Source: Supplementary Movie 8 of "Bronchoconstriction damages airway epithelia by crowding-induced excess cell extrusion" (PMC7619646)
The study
The authors constrict mouse airways, in living lung slices and in live mice, and examine the epithelial lining. They ask whether constriction affects cell extrusion (cells being squeezed out of the layer) and test drugs on it.

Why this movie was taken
It is the uncropped version of Movie 7, testing drugs added after a challenge has begun. It shows airways in an ex vivo lung slice from a mouse primed for five weeks with house dust mite allergen. Methacholine (MCH, makes airway smooth muscle contract; 500 mg/ml) is given for 15 min, then MCH with albuterol (a smooth muscle relaxant, 3.5 mM) and gadolinium (Gd3+, blocks stretch-activated and TRP channels) for about another 15 min. Single panel, apparently transmitted light with no fluorescent marker. The printed clock runs from 00:00 (labelled "Addition of MCH") to 32:00 (min:sec); 65 frames, about 30 s apart if evenly spaced. A scale bar is drawn without a length; the related figure uses 50 µm bars.

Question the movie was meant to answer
How do the airways and their epithelial lining look over time under MCH, and after albuterol and gadolinium are added?

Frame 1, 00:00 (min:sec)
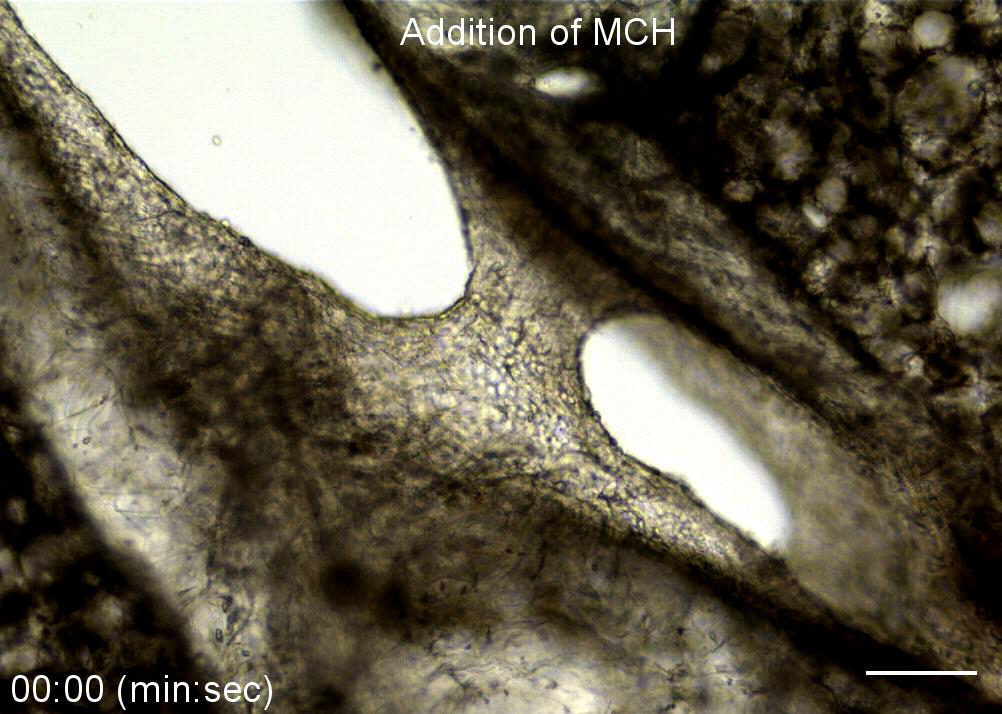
This is a slice of living mouse lung in which a conducting airway appears to be cut near a branch point, leaving two open lumens separated by a saddle of airway wall. The epithelium lines each lumen. Over the saddle it seems to be viewed face-on, as a cobblestone of small, tightly packed cells, while at the lumen edges it shows as a thin, dark, fairly smooth rim. In mouse airways this layer is mostly ciliated and club cells, wrapped by smooth muscle and connective tissue, probably the darker fibrous bands here. Foamy alveolar tissue lies outside and normally tethers the airway open; the pale band on the opposite side may be a vessel.

Methacholine is just being added. It acts on muscarinic receptors, chiefly M3, raising calcium in the smooth muscle and driving actomyosin contraction. The epithelium does not need to contract itself: as its perimeter shrinks it must fold, crowd or shed cells. Five weeks of house dust mite allergen probably makes the muscle more reactive. Albuterol later tests whether relaxing the muscle helps, and gadolinium whether blocking stretch-sensitive channels spares the lining.

For now the airways look relaxed: both lumens are wide and nearly empty, with no deep folds and no obvious clusters of shed cells.

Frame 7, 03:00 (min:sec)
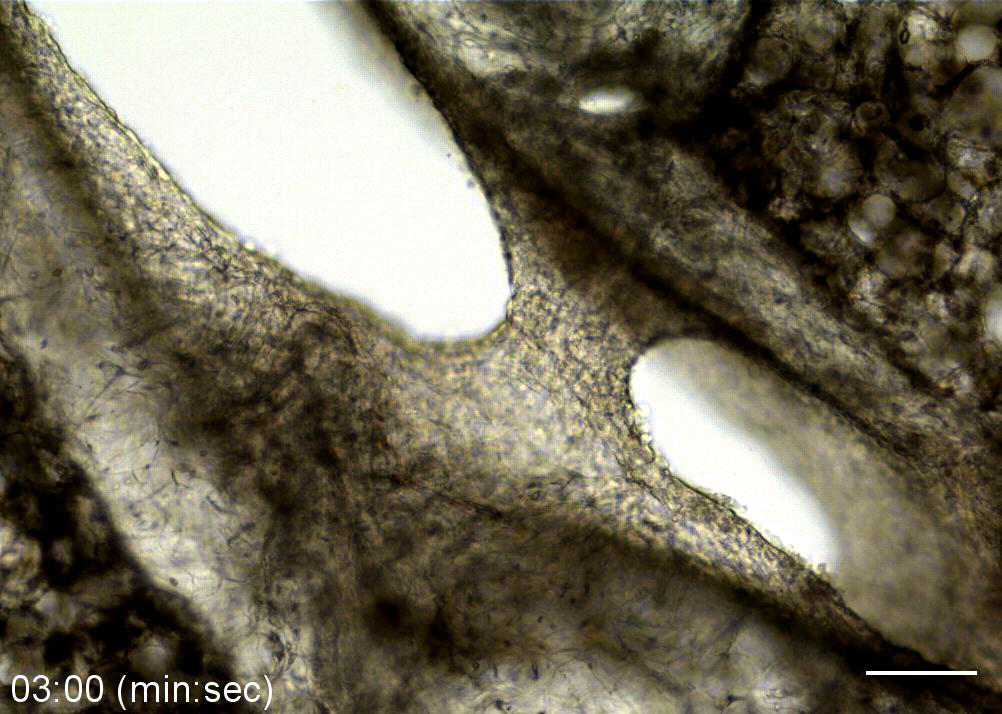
The airways have not constricted in the first three minutes of methacholine: the larger lumen keeps its width to within about 2%. The tissue is not simply sliding, though. The saddle between the lumens becomes about 5% wider, half of it before the focal plane shifts at 02:00, and the smaller lumen looks slightly narrower, mostly at that shift. Muscle pulling around the branch, tissue spreading or tilt could each do this; methacholine may also still be diffusing in.

The epithelium along the smaller lumen now shows a row of rounded, bright bumps and a few ragged tufts where its edge looked smoother. They appear abruptly at 02:00 as the focus changes and the cobblestone blurs, so most may simply have come into view. One bump near the upper end of that lumen does keep swelling from 02:00 to 03:00 after the jump, into a clear dome roughly 7 µm tall if the scale bar is 50 µm. That fits an apical bleb, membrane lifting off its actin cortex. Nothing sheds into the lumen, so extrusion is not established.

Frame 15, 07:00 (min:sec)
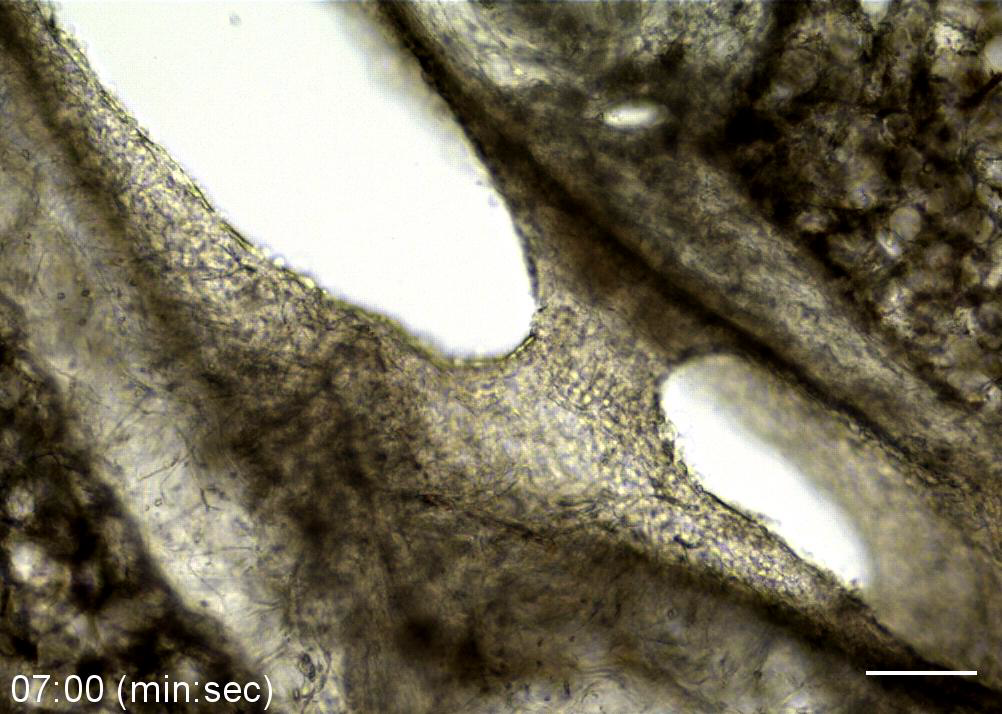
The lining epithelium is beginning to deform while the airways hold open after seven minutes of methacholine. On the saddle side of the larger lumen, toward its upper part, a thin strip of lining bows into the lumen from about 05:00, and by 07:00 a pale slit little more than 1 µm deep separates it from the wall, if the bar is 50 µm. This is probably epithelium starting to peel from its support. Crowding over a wall that muscle has stiffened or shortened could buckle it, as could fluid collecting beneath it.

In the smaller lumen the clear dome keeps swelling, to about 11 µm by 05:00–06:00, while its neighbours fade as the optical section changes. This growth across several frames is harder to blame on focus than the sudden row of bumps was, and it fits a real bleb. The larger lumen's saddle-side edge is also becoming beaded.

Wall, alveoli and small vessel still glide in the same direction. The larger lumen narrows by about 1% at mid-length and 4% near its rounded end, too little to separate muscle shortening from tissue deformation. Isolated specks crossing the lumen have no traceable source.

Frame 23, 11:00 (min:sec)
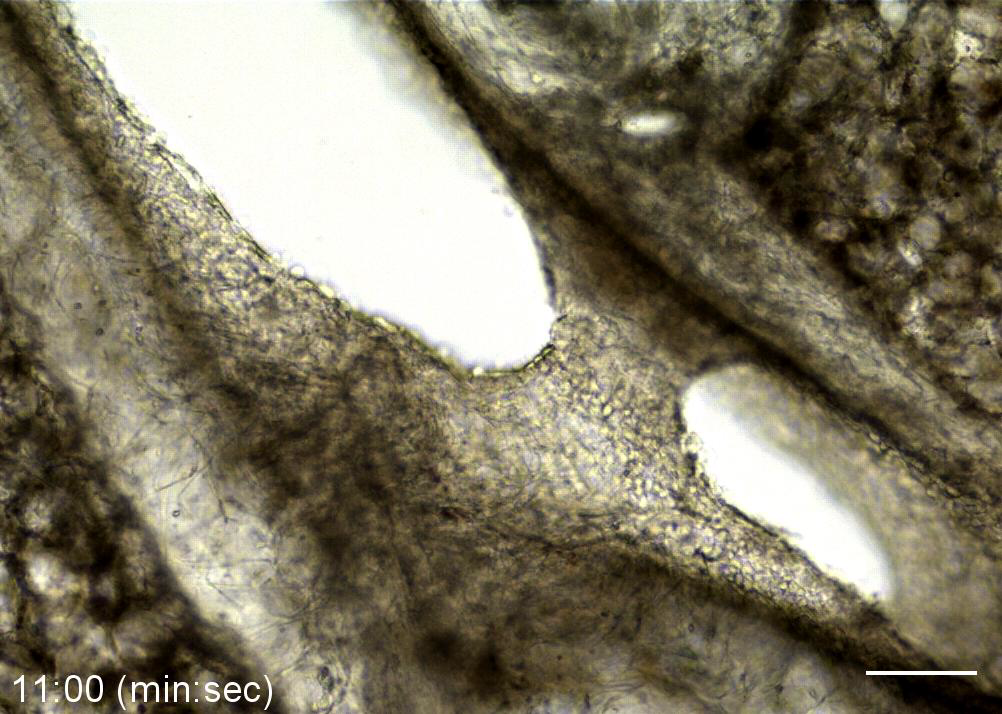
A strip of epithelium is separating from the airway wall although methacholine still has not closed the airways. On the saddle-side lining of the larger lumen, the strip moves about 3 µm further into the lumen between 07:00 and 11:00, and the slit beneath it opens from about 1.5 to 3.5 µm over a length near 20 µm, if the bar is 50 µm. The strip moves relative to the cells just below, so slice drift does not explain it. The lining is probably detaching at its base, with its sides still anchored.

Both lumens keep nearly their full width. The saddle is about 9% wider than at the start, though it gains little here. In other mouse lung slices small airways narrow within minutes, and mid-sized ones react more than those nearer the trachea [PMC3765301], so this may be a less reactive airway. The muscle could also be contracting almost isometrically, or its bands may have been cut. If so, tension or shear in the wall could still peel the lining without visible narrowing, but this is a guess.

The lumens stay nearly empty, with no cell traced leaving.

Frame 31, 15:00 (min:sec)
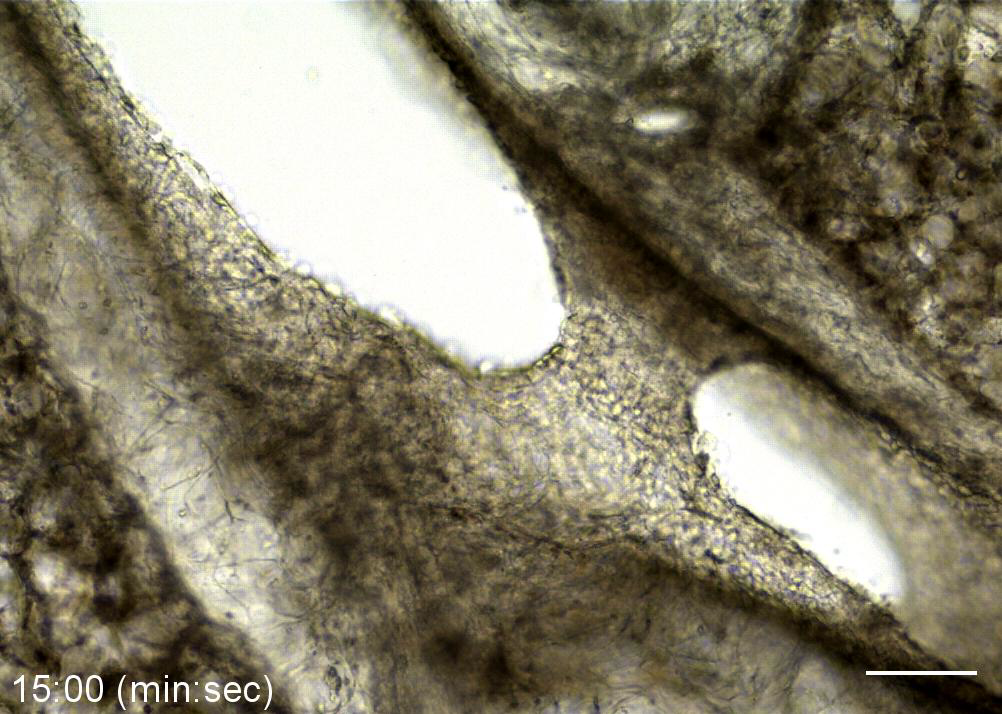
The lifted strip of epithelium reaches a plateau as the methacholine challenge ends, with the airways still open. The slit beneath the strip, on the larger lumen's saddle-side lining, deepens from about 3.5 to 4.5 µm if the bar is 50 µm. The strip stops moving inward by about 13:00 and stays attached at both ends. The epithelium has probably come away from its support here, rather than shedding single cells.

Elsewhere along the same edge, rounded, translucent bumps become more distinct and project into the lumen at several sites, the larger ones around 6 µm across. They could be apical blebs from stressed club cells or cells beginning to leave the layer; focus may exaggerate them. A few specks float in both lumens, but none can be traced to a bump, so completed extrusion is still not shown.

Both lumens keep roughly their width, and the larger one is if anything 2–3% wider than at 11:00, the wrong direction for constriction. Any force the smooth muscle generates is therefore not closing this part of the airway, and the damage to its lining has developed without visible narrowing.

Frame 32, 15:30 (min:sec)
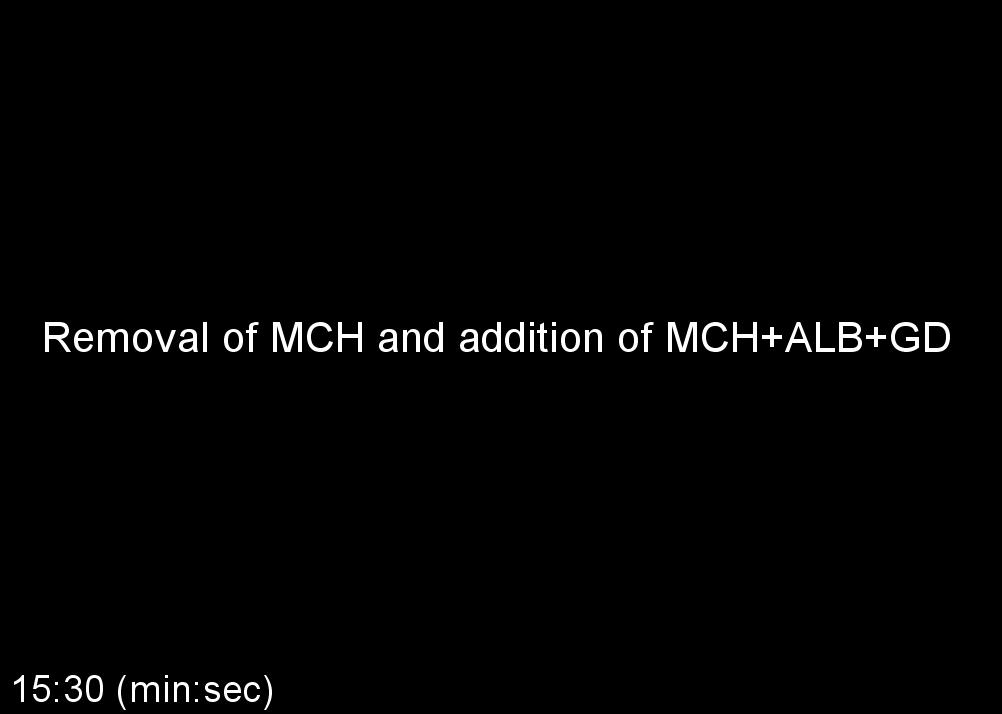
The tissue is hidden from here to 16:30 while the bath is exchanged, so no response can be read. Methacholine is removed and then returned together with albuterol and gadolinium, so the muscarinic drive on the smooth muscle should resume after the swap, now opposed.

Albuterol acts on β2 receptors, raising cAMP and lowering calcium and myosin activity in the muscle. Gadolinium blocks stretch-activated channels, such as Piezo1, which in other epithelia turns crowding into extrusion of live cells [PMC12571905]. Given together, their effects cannot be separated here.

Because the airways were still open at 15:00, they leave little constriction to reverse. The more useful test is in the larger lumen's saddle-side lining: whether the lifted strip settles back onto the wall or peels further, and whether the rounded bumps persist, retract or detach. Fluid exchange could itself move the slice, pull on loose epithelium or wash away cells, so a difference straight after the swap need not be a drug effect.

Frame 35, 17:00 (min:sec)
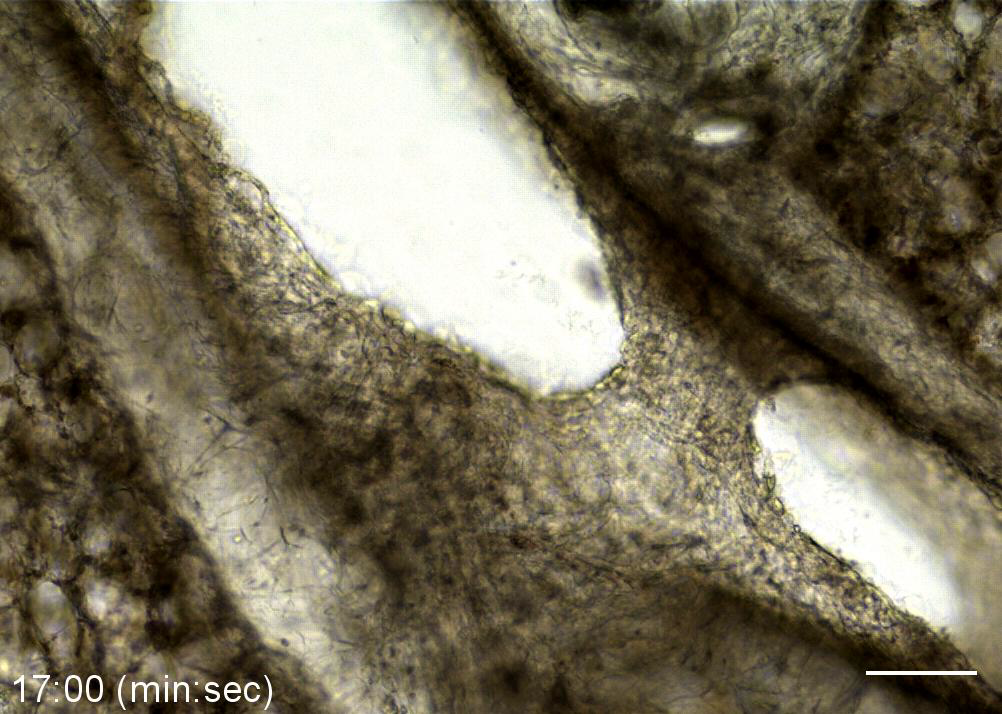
The lining comes out of the hidden bath swap more disrupted than before it. On the saddle side of the larger lumen the lifted strip now arches over a clear pocket nearly 7 µm deep, against about 4.5 µm at 15:00, if the bar is 50 µm. Beyond its upper end, cells that formed a fairly straight edge are bunched into a lumpy mass. Further along, large clear domes stand out from the lining, one about 17 µm across, where the bumps at 15:00 were mostly near 6 µm.

The epithelium may have peeled and swelled further under methacholine, or the fluid exchange may have pulled it; about two minutes are unseen, and the slice has moved and refocused. The domes are probably apical blebs, or membrane raised over fluid.

Both lumens stay wide and the saddle is intact, so albuterol cannot be credited with that openness. It is too early to judge gadolinium. Fine specks and one blurred body near the larger lumen's rounded end could be shed cells, mucus or debris stirred up by the exchange; none can be traced to the lining.

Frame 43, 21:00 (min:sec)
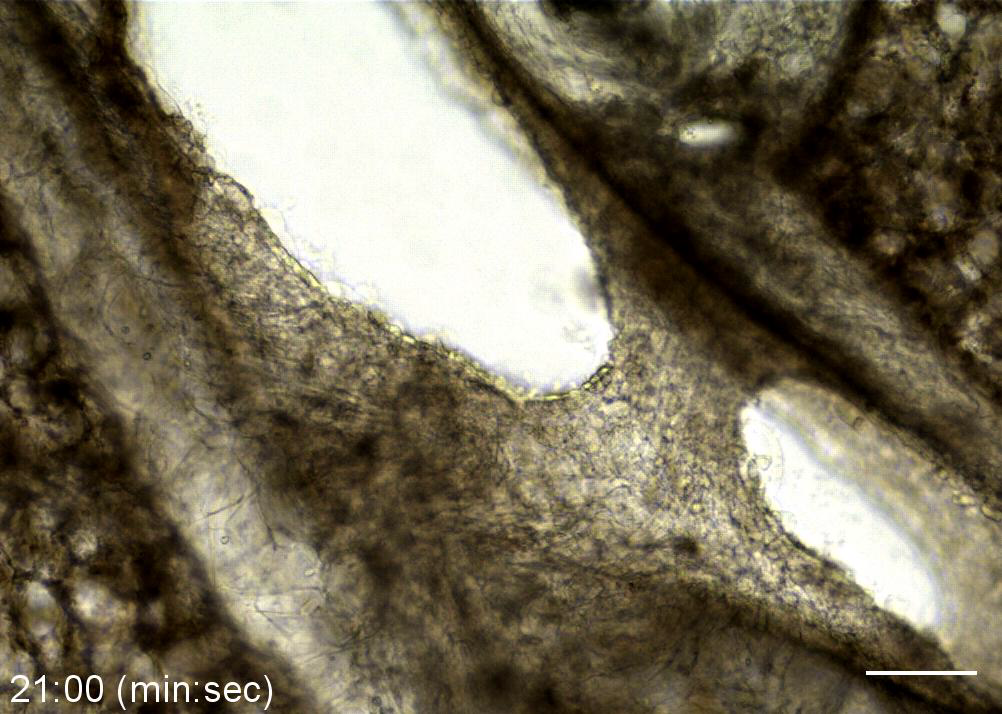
The lifted lining starts to settle back under methacholine with albuterol and gadolinium. The pocket beneath the arched strip narrows from nearly 7 to about 5.5 µm between 17:00 and 21:00, mostly by 18:00, if the bar is 50 µm, and cell texture now shows below the arch. The large clear domes further along the saddle-side edge also draw in, their outer edges retreating by 2–3 µm. Partial reattachment and bleb retraction would explain this. The cobblestone sharpens steadily over the same minutes, so part of the change may be a moving optical section through rounded shapes.

Gadolinium could be easing the lining by quieting stretch-activated channels, and albuterol by relaxing the wall beneath it; recovery after the disturbance of the swap is equally possible. The larger lumen is only about 2% wider than at 17:00, so there is no clear reopening to explain it.

In the smaller lumen a faint, thin arc becomes visible by about 18:00, already at nearly full size, enclosing an irregular fragment beside the wall. The bunched cells at the upper end stay put. No protrusion is seen detaching.

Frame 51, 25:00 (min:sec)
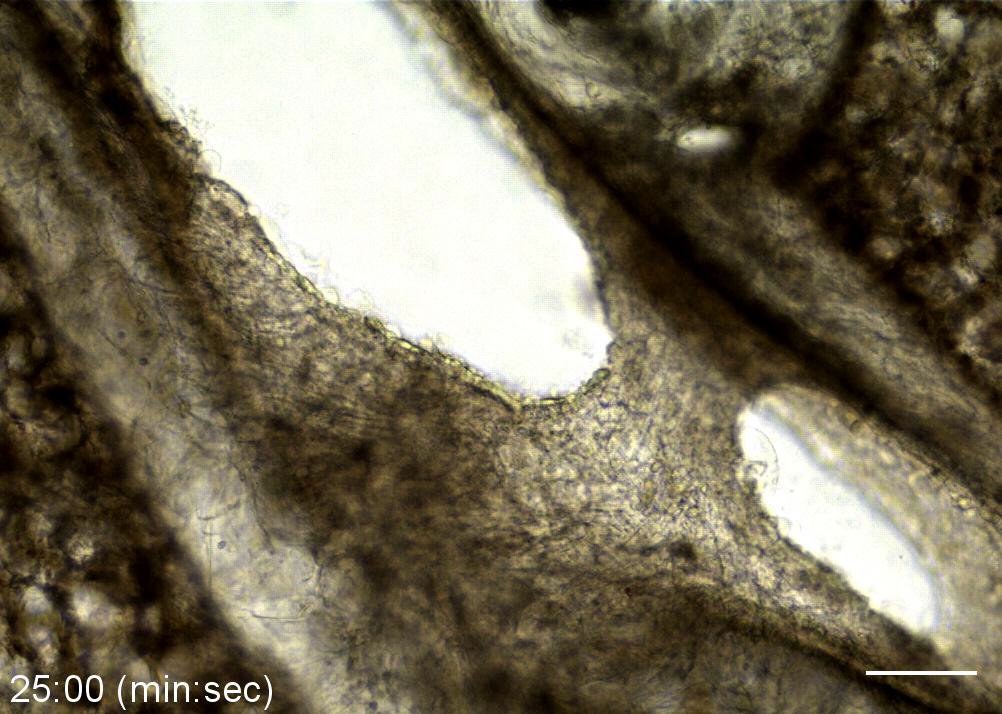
The lining continues to settle slowly under methacholine with albuterol and gadolinium. The pocket beneath the arched strip narrows further, from about 5.5 to 5 µm if the bar is 50 µm, and one of the large domes further along the saddle-side edge draws in by almost another 2 µm. The strip lies closer to cell-textured tissue, consistent with slow, partial reattachment, though the refocusing continues and could add to it.

Two structures look new but mostly are not growing. A thin-walled sphere at the upper end of the saddle-side lining gains a crisp outline by about 22:00 and then keeps the same reach. The arc in the smaller lumen sharpens without enlarging. Both look like membrane raised from the cortex, probably blebs or, for the broad arc, a pocket of fluid or mucus. Blebs in other cells usually retract within one to two minutes [PMC4632591]; ones that last this long suggest injury or weak cortical repair, although apocrine-like secretion by club cells is possible.

Both lumens remain open, the larger about 2% wider than at 21:00. No bleb or whole cell is seen detaching.

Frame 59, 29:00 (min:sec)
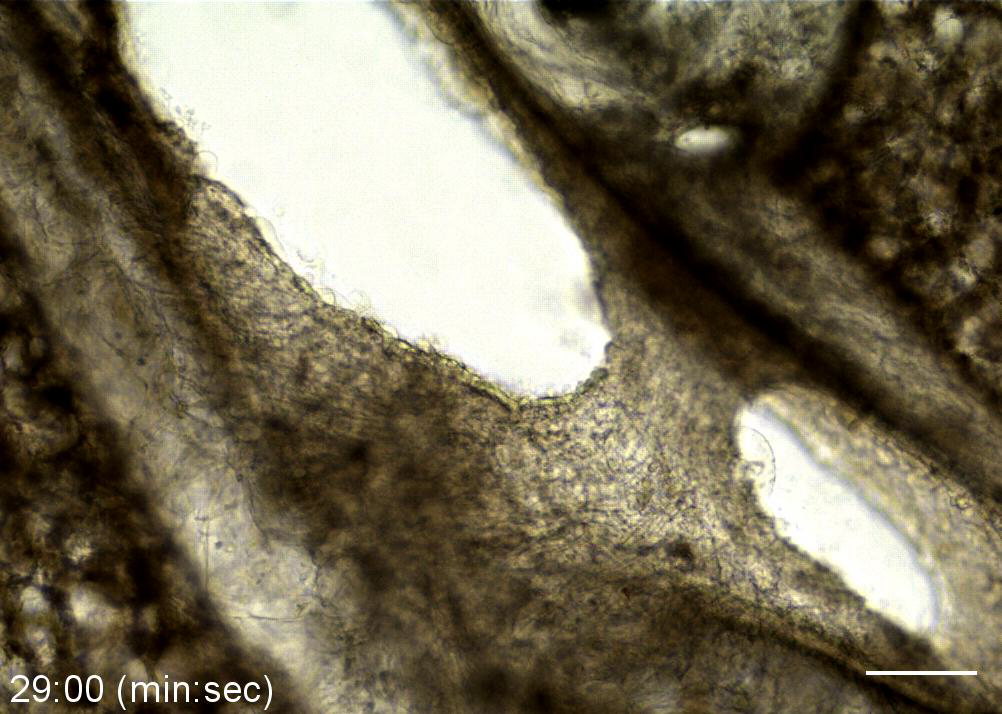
The lining epithelium is approaching a steady state and does not swell further under methacholine with albuterol and gadolinium. The sphere at the upper end of the saddle-side lining keeps the same reach into the lumen, and the arc in the smaller lumen keeps its size while its outline darkens. The domes further along the edge have stopped drawing in or do so by well under 1 µm. The pocket beneath the arched strip narrows only slightly, from about 5 to 4.5 µm if the bar is 50 µm.

The settling that followed the swap is therefore nearly exhausted, with the surface still blebbed. Cells that keep such protrusions have probably lost control of their cortex or volume, whereas the strip, still joined to the wall at its ends, can sink back without that repair. No bleb or whole cell visibly detaches.

The saddle's far end shifts outward very slightly while the opposite wall and small vessel stay nearly still. This stretch, about one per cent at most, could be muscle easing under albuterol, but slice creep is equally possible.

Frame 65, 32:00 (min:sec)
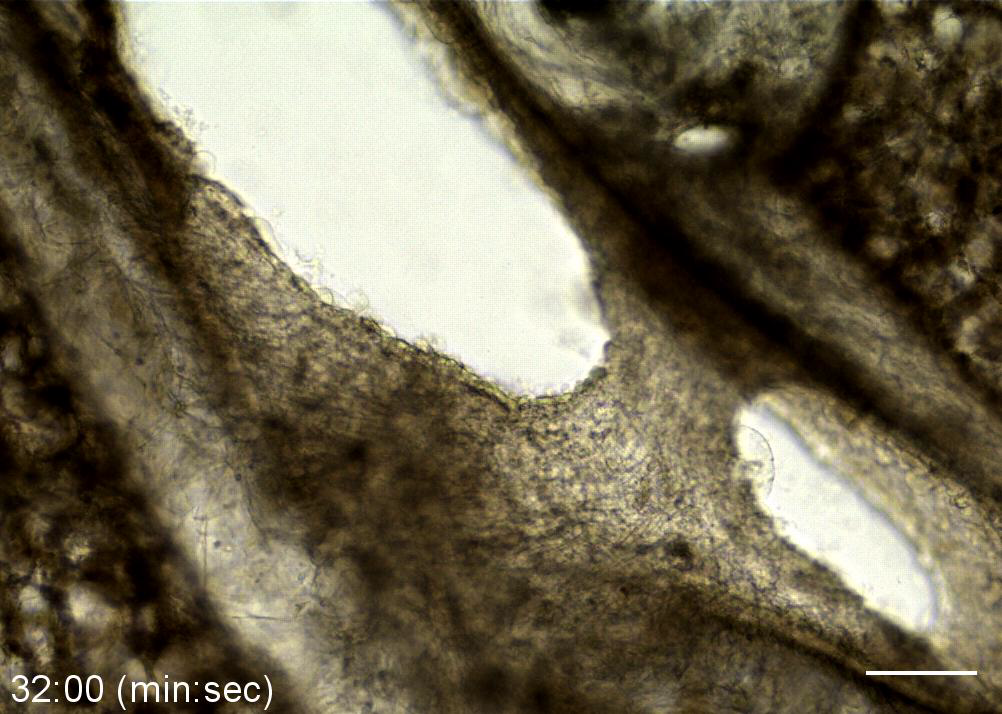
The airways end the movie open and still, and the epithelium has reached a near-steady state under methacholine with albuterol and gadolinium. Both lumens and the saddle keep their size. The slight outward stretch I noted does not continue, which weakens the idea of muscle progressively easing under albuterol.

The strip that arched over a pocket nearly 7 µm deep at 17:00 now stands little more than 4 µm above the wall, if the bar is 50 µm, about where it was before the swap. That is a partial settling back, with a pale gap still visible, rather than complete reattachment.

The sphere at the upper end of the saddle-side lining and the clear outlines further along that edge persist without growth. The thin arc in the smaller lumen also holds its shape. It spans roughly 30 µm, several cells wide, so fused blebs or a membrane-bound pocket of fluid or mucus are more likely than one bleb.

No cell is seen leaving. Because this field never clearly constricted, it cannot show reversal by albuterol. The lining stopped peeling and partly settled with gadolinium present, but this movie alone cannot assign that to gadolinium.

